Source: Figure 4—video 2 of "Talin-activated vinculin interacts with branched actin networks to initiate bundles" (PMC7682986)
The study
The authors use purified proteins, without cells, to test how full-length human vinculin, activated by a talin fragment (VBS1), affects the organization and dynamics of actin networks made by the Arp2/3 complex.

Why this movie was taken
It is the control for experiments in which micropatterned spots on passivated glass carry talin VBS1. Here the spots (3 µm dots) are coated with bovine serum albumin (BSA) instead. The flow chamber receives 0.3 µM fluorescent actin, 300 nM inactive Alexa-488 vinculin, 18 nM Arp2/3 complex and its activator, 80 nM WAVE WA. Imaging is by TIRF microscopy, which shows only what is close to the glass. Single panel; the white circle marks the BSA-coated spot. The cyan channel is not labelled in the frames; it is most likely actin (Alexa-647 in the caption). Methods give one image every 15 s; the printed clock, probably min:s, reads 22:15 in the last frame. No clock is visible in the first frame. Scale bar 4 µm.

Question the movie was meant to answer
How does a branched actin network behave on and around a BSA-coated spot over time?

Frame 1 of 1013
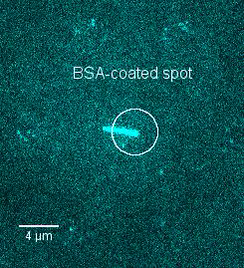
Actin polymerization is only beginning here: little polymer lies near the glass apart from one rod about 3.5 µm long, which runs from outside the BSA spot to near its centre. The rod is probably a filament, a small bundle or an early network seed; at this brightness its apparent thickness cannot tell these apart, and no branches are resolved. The faint specks elsewhere may be short filaments or small actin clusters, and the diffuse haze is consistent with labelled monomers in solution.

In this purified system, WAVE WA brings actin monomers to Arp2/3 and activates it. Arp2/3 then binds the side of an existing filament and nucleates a daughter at about 70°. Each daughter can serve as a new mother, so branching is autocatalytic and usually starts with a lag. From known rate constants, barbed ends at 0.3 µM actin should grow at roughly 0.3 µm per minute.

Full-length vinculin is normally autoinhibited, its head masking the actin-binding tail until talin VBS1 opens it. BSA should not do this, so the control asks whether a branched network forms, spreads or stays on a spot that cannot activate vinculin. The rod overlaps the spot, but one frame cannot show whether it is bound there or merely landed nearby.

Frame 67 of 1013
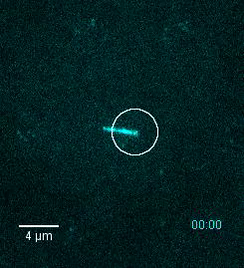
The actin has not visibly changed: the clock now reads 00:00, and the rod and faint specks keep the same positions and shapes. The opening frames were probably this same starting image displayed with stronger contrast, so the dimmer haze and thinner rod do not show actin loss or depolymerization.

This is therefore the starting state of the control: one straight actin structure about 3.4 µm long, with no resolved branches. It now looks narrow and unevenly bright, brighter along its middle, which fits a single filament or a small bundle with overlapping filaments. At the roughly 0.3 µm per minute expected here, one barbed end would need about 10 minutes to grow this long. The rod therefore probably formed before imaging began, or was carried in preassembled. It could serve as a mother filament for Arp2/3, but whether it is attached to the BSA is still unknown.

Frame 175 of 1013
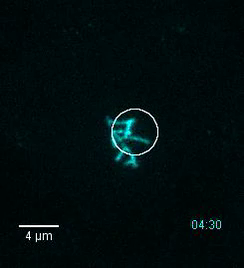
Arp2/3 is turning the single rod into a branched network, so the rod did serve as a mother filament. An end forks at 01:30 and a side branch stands clear by 01:45; by 02:15 the rod is about 5 µm long, with two branches at steep angles, as expected for Arp2/3 daughters seen in projection. Those branches are at least as bright as the rod, and the rod bends between images, so it is probably one filament rather than a bundle. Branches then multiplied, and by 04:30 they form a compact cluster of many crossing arms, about 6 µm across, consistent with daughters becoming mothers.

The actin is not fixed to the BSA. The rod swung round, lay mostly outside the spot at 01:30, then returned, while the faint specks stayed put. The network kept rearranging afterwards, so it is probably diffusing near the glass, perhaps loosely confined. Apparent gaps may be segments leaving the TIRF layer rather than breaks.

The rod's early lengthening, roughly 0.7 µm per minute, suggests my earlier 10-minute estimate was too long, although it still formed before imaging. Nothing here requires active vinculin.

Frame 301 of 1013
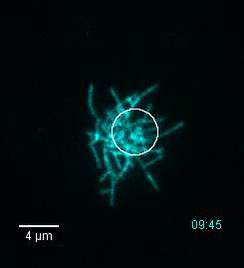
Arp2/3 branching is now building a dense, radiating network: the cluster expands from about 6 to 13 µm along its longest axis by 09:45. Up to 07:00 it is a sparse set of arms; the largest gain in density comes afterwards, as expected if each daughter offers new sites for branching. The core, probably the oldest part, has had the most time to collect branches and its filaments blur together. The single arms at the rim are probably younger daughters, with fast-growing barbed ends pointing outward. The network advances about 0.7 µm per minute on each side, close to the rod's earlier lengthening, and no capping protein is listed to stop these ends.

Arms still swing, probably by thermal motion, while the network's centre stays within about 1 µm of the middle of the spot. Branches extend past the spot's edge and splay without obvious bundling, so BSA does not confine growth. The core's persistence could reflect slower diffusion of a larger network or weak, nonspecific contact; it does not show specific anchoring.

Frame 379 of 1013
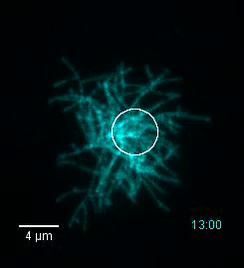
The network is now branching at its rim as well as its core: arms that were mostly bare at 09:45 carry short side branches by 10:45, and by 13:00 many end in forked tufts. Arp2/3 is therefore using newly grown filaments as mothers, the feedback behind autocatalytic growth. The network widens to about 17 by 16 µm, its edge advancing 0.8–1 µm per minute on each side with no obvious slowing, so monomer does not yet appear limiting. This is above the 0.3 µm per minute I predicted; the effective actin concentration may be higher than assumed, and swinging arms make edge measurements imprecise.

Filaments fill in around the core and blur together, but they still radiate and cross rather than gather into thick parallel bundles. Arms keep changing direction and the core's texture reshuffles, so filaments stay mobile. The network now reaches well beyond the spot on all sides, somewhat unevenly. BSA thus permits growth without visibly shaping it, as expected if vinculin stays autoinhibited, though vinculin itself is not shown.

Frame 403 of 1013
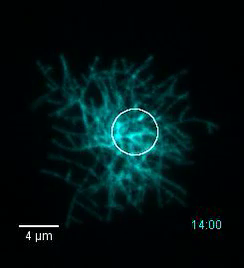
Arp2/3 keeps adding branches to the outer network while existing arms lengthen, so by 14:00 finer, forked filaments fill more of the space between arms. The network is now about 19 µm across its widest direction, up from 16, but hardly longer in the perpendicular one. Because arms swing, that unevenness need not mean uneven polymerization. One long, isolated arm can be followed: its tip sweeps nearly 3 µm sideways within 15 s, far too fast for growth, yet moves only about 0.7 µm farther from the spot's centre over the minute. That resembles the earlier elongation rate and is probably a better guide than the network's edge. The arm also gains a short fork near its tip, consistent with Arp2/3 branching on recently grown actin.

Over the BSA, bright streaks form, shift and vanish between images. They are probably filaments overlapping or moving closer to the glass, rather than stable bundles, so the core still behaves as mobile, unanchored actin.

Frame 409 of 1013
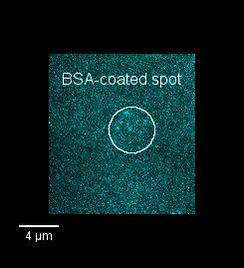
The branched network has not disassembled: the movie most likely cuts here to another BSA-coated spot at an early stage. A network 19 µm across could hardly vanish between successive images, and the field's dimensions and the spot's position change too. No clock is visible, so this scene cannot be placed on the first recording's timeline.

Actin here shows no resolved filament or branch, unlike the first spot, which began with a rod about 3.5 µm long. A few faint specks over the upper half of the spot barely exceed the noise; they may be short filaments or small actin clusters, perhaps weakly adsorbed to the BSA. The grainy haze is probably labelled monomer and camera noise, exaggerated by strong contrast.

Arp2/3 needs a mother filament, so branching here may depend on spontaneous nucleation or a filament arriving from solution. This repeat can show whether the first network's position over BSA was chance.

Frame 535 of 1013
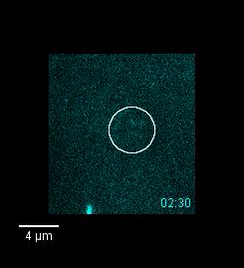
No branched network has started on this second BSA spot by 02:30, whereas actin at the first spot was already branching by 02:15. The few specks over the BSA flicker without lengthening into filaments, so they are not visibly serving as mothers for Arp2/3. Several light up repeatedly at the same places, which fits actin weakly adsorbed to the spot, and the spot stays about 15% brighter than its surroundings, from such adsorption or from background in the coating. The restarted clock supports a separate recording.

A bright actin structure has instead appeared more than 6 µm beyond the spot's rim, cut off by the field edge. It was absent at 02:15, only 15 s earlier, so growing the visible part of nearly 1 µm would need over 3 µm per minute. It therefore more likely already existed and drifted in or dropped into the TIRF layer, as a filament or part of a small network. The dimmer haze is probably display contrast reset by this bright object, not monomer loss.

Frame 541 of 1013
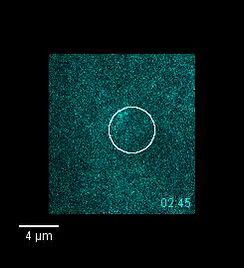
The bright actin structure beyond the spot's rim was mobile rather than anchored: it is gone from the field edge 15 s after it was seen. Its visible part was nearly 1 µm long, or about 370 subunits per filament, so disassembly would need roughly 25 subunits lost per second from each filament. That is well above known rates for bare actin at a filament's ends, and no severing protein is listed. It more likely diffused out of the field or rose above the TIRF layer, as a free bundle or small network can. The haze brightens again as this object leaves, which supports a display-contrast reset rather than a change in monomer.

Actin over the BSA still shows no resolved filament or branch at 02:45. The faint specks near one side of the spot stand out slightly more, but no more than the rescaled contrast and flicker could explain. The passing structure evidently did not seed Arp2/3 branching here, and the BSA did not visibly capture it.

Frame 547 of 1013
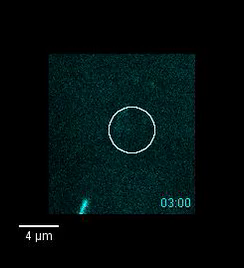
A bright actin structure is back at the field edge 15 s after none was visible there, now a tapered rod with about 1.6 µm in view and its tip roughly 6 µm from the spot's rim. Polymerization cannot explain this: growing that much in 15 s would be over 6 µm per minute, against about 0.7 for the filaments at the first spot. Actin that already existed must have swung, slid or dropped into the TIRF layer.

Its return suggests the 02:30 structure did not simply diffuse away, as I favoured; both sightings may be one mobile filament, or an arm of a larger network centred outside the field. A second passing object is also possible. It stands out over the haze about as strongly as the rod that started the first network, so a single filament would suffice, and no branch is resolved.

Over the BSA, actin still forms no filament, and the specks fade along with the haze, as display rescaling would produce. Suitable mother filaments thus seem to be nearby, but none has settled on this spot.

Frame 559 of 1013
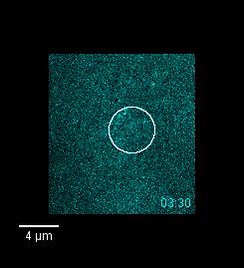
The bright actin rod at the field edge is loose and turns freely, which argues against its being fixed along its length to the glass. By 03:15 its visible part had rotated about 80° while staying roughly 1.6 µm long, and by 03:30 it was gone. Its tip moved about 1.5 µm in 15 s, far faster than polymerization, so thermal swinging is the likely cause. Repeated disappearance and return near the same place favours one mobile object, either a free filament or an arm of a larger network mostly outside the field. It probably left the field or rose above the TIRF layer again, since disassembly would have to be implausibly fast.

Over the BSA, a few specks near one side of the rim stand out again as the display contrast rescales. Their recurrence there suggests weakly adsorbed actin, but none has lengthened into a resolvable filament. Arp2/3 therefore still has no visible mother filament on this spot, and the BSA has not captured the nearby rod.

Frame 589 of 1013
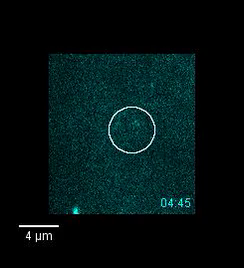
Branched assembly has still not started on this second BSA spot by 04:45, when the first spot already carried a many-armed cluster. Actin specks over the BSA light up together in a dotted row about 2.5 µm long at 04:15, and the one near the centre brightens further at 04:30 and persists at 04:45. The row does not become a continuous filament. Specks have appeared at these same positions in earlier images, so it is more likely several separately adsorbed clusters that happen to be bright together than a filament dipping into the TIRF layer. A speck outside the spot also recurs in place without elongating, so adsorption is not exclusive to the BSA, but many more of these sites lie on the spot than around it.

The bright actin at the field edge shows at 03:45, leaves only traces at 04:00 and 04:15, and is back at 04:45, always within about 1 µm along that edge. Such faithful return favours an arm of a larger network outside the field, or a locally tethered filament, over a freely drifting one. If so, Arp2/3 branching may be under way away from the BSA.

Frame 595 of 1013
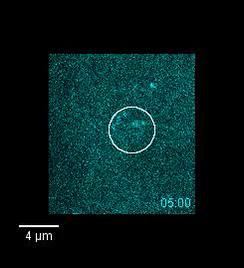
Actin over this second BSA spot remains a scatter of small specks, with no resolved branched network at 05:00. The central speck seen at 04:30 and 04:45 is still in place, which makes brief noise less likely and supports a weakly adsorbed cluster or short filament. A second speck lies about 1 µm beside it, at a place that was also bright in the first minute and again around 04:00. It is therefore more likely a site that brightens again than new growth, which would add only about 0.2 µm in 15 s.

Actin outside the spot behaves similarly in one place: the recurring speck about 3 µm from the rim, seen since about 02:00, is now the brightest in view but has not moved. Some of this gain is display contrast, rescaled as the mobile structure at the field edge disappears again. Stable specks are thus possible off the BSA, yet they are much more crowded on it, which suggests weak adsorption to the coating. None has become a clear mother filament for Arp2/3.

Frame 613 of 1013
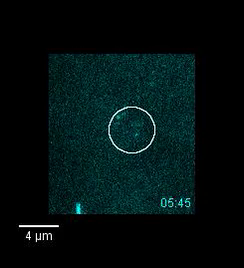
The actin structure at the field edge, after vanishing at 05:00, returns and stays visible in three successive images, its longest unbroken stay so far. Its visible length rises from about 0.6 µm at 05:15 to 0.8 and then 1.05 µm at 05:45, roughly 0.9 µm per minute. That is close to elongation at the first spot, so barbed-end growth is possible. But it also tilts and shifts slightly, and it showed 1.6 µm earlier, so an existing arm sliding into view or settling into the TIRF layer explains the gain equally well. Its repeated return still favours an arm of a larger network outside the field.

Over the BSA, actin still makes no filament for Arp2/3 to branch from. The central pair dims by 05:30, and the speck that is brightest at 05:45, about 1 µm away, also showed at 04:15 and 04:30. Actin therefore seems to blink at a handful of fixed sites rather than spread or elongate, as short pieces weakly held on the coating would if they wobble in and out of the TIRF layer or exchange with solution. A speck near the rim likewise holds its place from 05:30 to 05:45.

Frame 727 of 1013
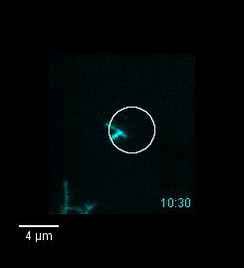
Arp2/3-branched actin has now reached this second BSA spot, almost certainly preassembled rather than grown there. At 10:15 the spot still held only faint specks; at 10:30 a main filament about 2.4 µm long crosses its rim, with a 1 µm side arm at roughly 70° in projection, the angle expected of Arp2/3. Growing that in 15 s would need over 9 µm per minute, about ten times the rates seen earlier, so it drifted in or dropped into the TIRF layer. The specks kept to the same sites over these minutes and none visibly lengthened into a mother filament. The newcomer could now supply mothers here, but one image cannot show whether it stays.

The mobile structure at the field edge is now clearly branched. It pivoted as a single short arm until 08:45, a second piece entered beside it at 09:00, and by 09:45 several arms are in view, two about 3 µm long. This supports the larger-network interpretation, although settling and growth cannot be separated. Its dimming at 10:30 is at least partly contrast rescaling. Branching thus proceeds away from the BSA too.

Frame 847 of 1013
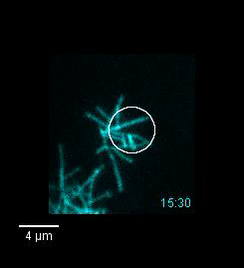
Arp2/3 is amplifying the actin that arrived at 10:30 into a branched network, so it stayed and served as the seed. Two or three short arms at 11:15 become about six by 13:00 and a radiating array of about ten by 14:30. By 15:30 the network spans about 9.5 µm, up from 2.4 µm. One arm lengthens from roughly 4.3 to 6.2 µm between 13:45 and 15:30, about 1 µm per minute, close to the first spot's rates. The delay here probably reflects late arrival of a mother filament rather than slower growth.

The hub stays within about 1 µm of the spot's rim while its arms swing, suggesting a loose, nonspecific contact or slow diffusion. Its arms spread both over the BSA and away from it. Some run side by side at 13:45 but have splayed by 14:30, so there is no stable bundling.

The neighbouring network also branches into a mesh away from the spot, confirming that BSA is not needed. The two networks nearly meet by 15:30, but no fusion is resolved.

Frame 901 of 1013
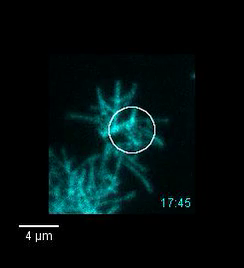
Arp2/3 keeps amplifying the network beside this second BSA spot: between 15:30 and 17:45 it widens from about 6.5 to 10 µm, with more arms and a meshwork filling in over the spot. Averaged around its free side, the network's edge moves from about 3.4 to 4.7 µm from the hub, roughly 0.5 µm per minute, and arms now pass the far rim, so BSA is not confining growth. Bright streaks over the BSA shift and turn between images at first. From about 16:30 one streak running in from the hub recurs in every image, joined by a second branching off it, so filaments over the spot are becoming steadier around a loosely held or slowly diffusing hub.

The neighbouring network, off the BSA, is denser still. Arms of the two networks cross from about 17:15, but overlap in projection cannot show whether they are linked. Its haze rises sharply between 17:15 and 17:45, too fast for steady elongation alone; filaments settling into the TIRF layer or motion blur probably contribute. Arms overlap yet keep splaying, so no stable bundling appears, as expected if vinculin stays inactive.

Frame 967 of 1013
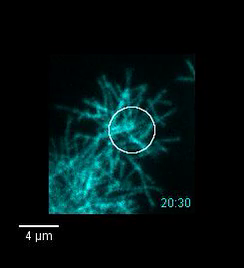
Arp2/3 keeps branching the network and its edge keeps moving outward: averaged around the free side, it advances from about 4.7 to 6 µm from the hub between 17:45 and 20:30, still roughly 0.5 µm per minute. Monomer therefore does not yet look limiting, even with two dense networks consuming actin. New forks also appear on rim arms beyond the far side of the spot, so recent filaments still serve as mothers.

The hub stays at the rim while its outer arms reorient. Over the BSA, the streak running in from the hub and a second branching off it recur in most images, and their pattern is still recognizable more than a minute later. Most of the neighbouring network, off the BSA, rearranges within about 45 s; its own bright streak shifts and tilts, more like overlapping or transiently aligned filaments. The steadier core could mean weak contact with the BSA, or only crowding near a large, slow hub; it does not show bundling.

The networks now interpenetrate, without resolved linkage. A third structure at the opposite field edge, with two arms about 60° apart, vanishes at 19:30 and is back by 20:00, so branching again occurs away from BSA.

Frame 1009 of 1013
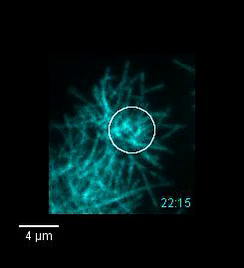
Arp2/3 is now mostly filling in the second spot's network rather than extending it. Between 20:30 and 22:15 short arms close many gaps around the far rim, while the edge, averaged around the free side, moves only from about 6 to 6.4 µm from the hub, roughly 0.2 µm per minute and less than half the earlier rate. Growth has probably slowed, as falling monomer would predict, although less than two minutes of swinging arms make the rate uncertain.

Over the BSA, the streak running in from the hub and its branch remain recognizable through most of these images, even as more filaments turn them into a patchy mesh by 22:15. They hold their places better than most of the neighbouring network, whose own streak comes and goes, then disperses. Filaments over this spot are thus steadier than those off it, but they still look like overlapping members of a mesh rather than a growing bundle.

The hub still stays at the rim, so weak nonspecific contact remains possible. Overall, both spots show branching continuing on and off BSA, with splayed arms whose outer parts swing and no clear bundling, as expected if vinculin stays autoinhibited.

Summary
WAVE WA activates Arp2/3, which nucleates daughter filaments on the sides of existing ones. Each daughter can become a mother, so one seed can grow into a radiating network. At the first BSA spot, a rod about 3.4 µm long, probably a single filament, was already present at 00:00. It carried a side branch by 01:45, was a many-armed cluster by 04:30, and spanned about 19 µm by 14:00, with forked tips showing that new filaments also served as mothers.

The movie then cuts, most likely to a second spot, where only faint actin specks, blinking at fixed sites on the coating, appeared until 10:15. At 10:30 a branched fragment, preassembled elsewhere, crossed the rim and became the seed. It spanned about 9.5 µm by 15:30 and 12.5 µm by 20:30, while a neighbouring network grew off the BSA and interpenetrated it. By 22:15 the network was mainly filling in. Outer arms swung and splayed throughout, and neither network visibly disassembled.

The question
On and around BSA, the branched network grows outward past the spot, with mobile, splayed arms and no clear bundling; BSA neither confines growth nor is needed for it. Both recordings show this clearly: frames 175–403 at the first spot, and 727–1009 at the second, including branching off the BSA.

The movie answers only partly whether BSA holds actin. At the first spot, filaments over the BSA rearranged about as fast as equally dense parts of the network off it. At the second, they became steadier after about 16:30, more so than most of the neighbouring network. In the companion movie of a VBS1 spot, filaments over the spot are caught and change far less between images, so any hold by BSA is much weaker. The result fits autoinhibited vinculin, but vinculin is not shown here.

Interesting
1. Seed arrival may set the start of branching. The first spot began with a rod; the second waited until 10:30, then single arms grew at similar rates. Specks adsorbed on the second spot for ten minutes did not visibly elongate or branch. Moderately sure, from two spots. Adding preformed filaments at known densities should shorten the delay.

2. Both hubs stayed near the spots, and the second core steadied with time. This could mean weak adsorption, as the crowded specks on that spot suggest, or merely slow diffusion of a large network; spots with networks may also have been chosen for display. The drawn circle is about 4.5 µm wide, larger than the stated 3 µm dots, so the second hub may lie off the coating. Low confidence. Tracking hubs on BSA and on bare passivated glass, with and without gentle flow, would separate these.

3. Single arms lengthened at about 0.7–1 µm per minute, against roughly 0.3 expected at 0.3 µM actin. Elsewhere, filaments at 1 µM actin add about 9 subunits per second, near 1.5 µm per minute [PMC4375888], so effective actin may be nearer 0.5–0.7 µM. The second network's edge moved at about 0.5 µm per minute until 20:30, then at about 0.2, which may show monomer running low. Low to moderate confidence, since swinging arms blur the rates. Tracking single barbed ends at several actin concentrations, and replenishing monomer late, would test both.

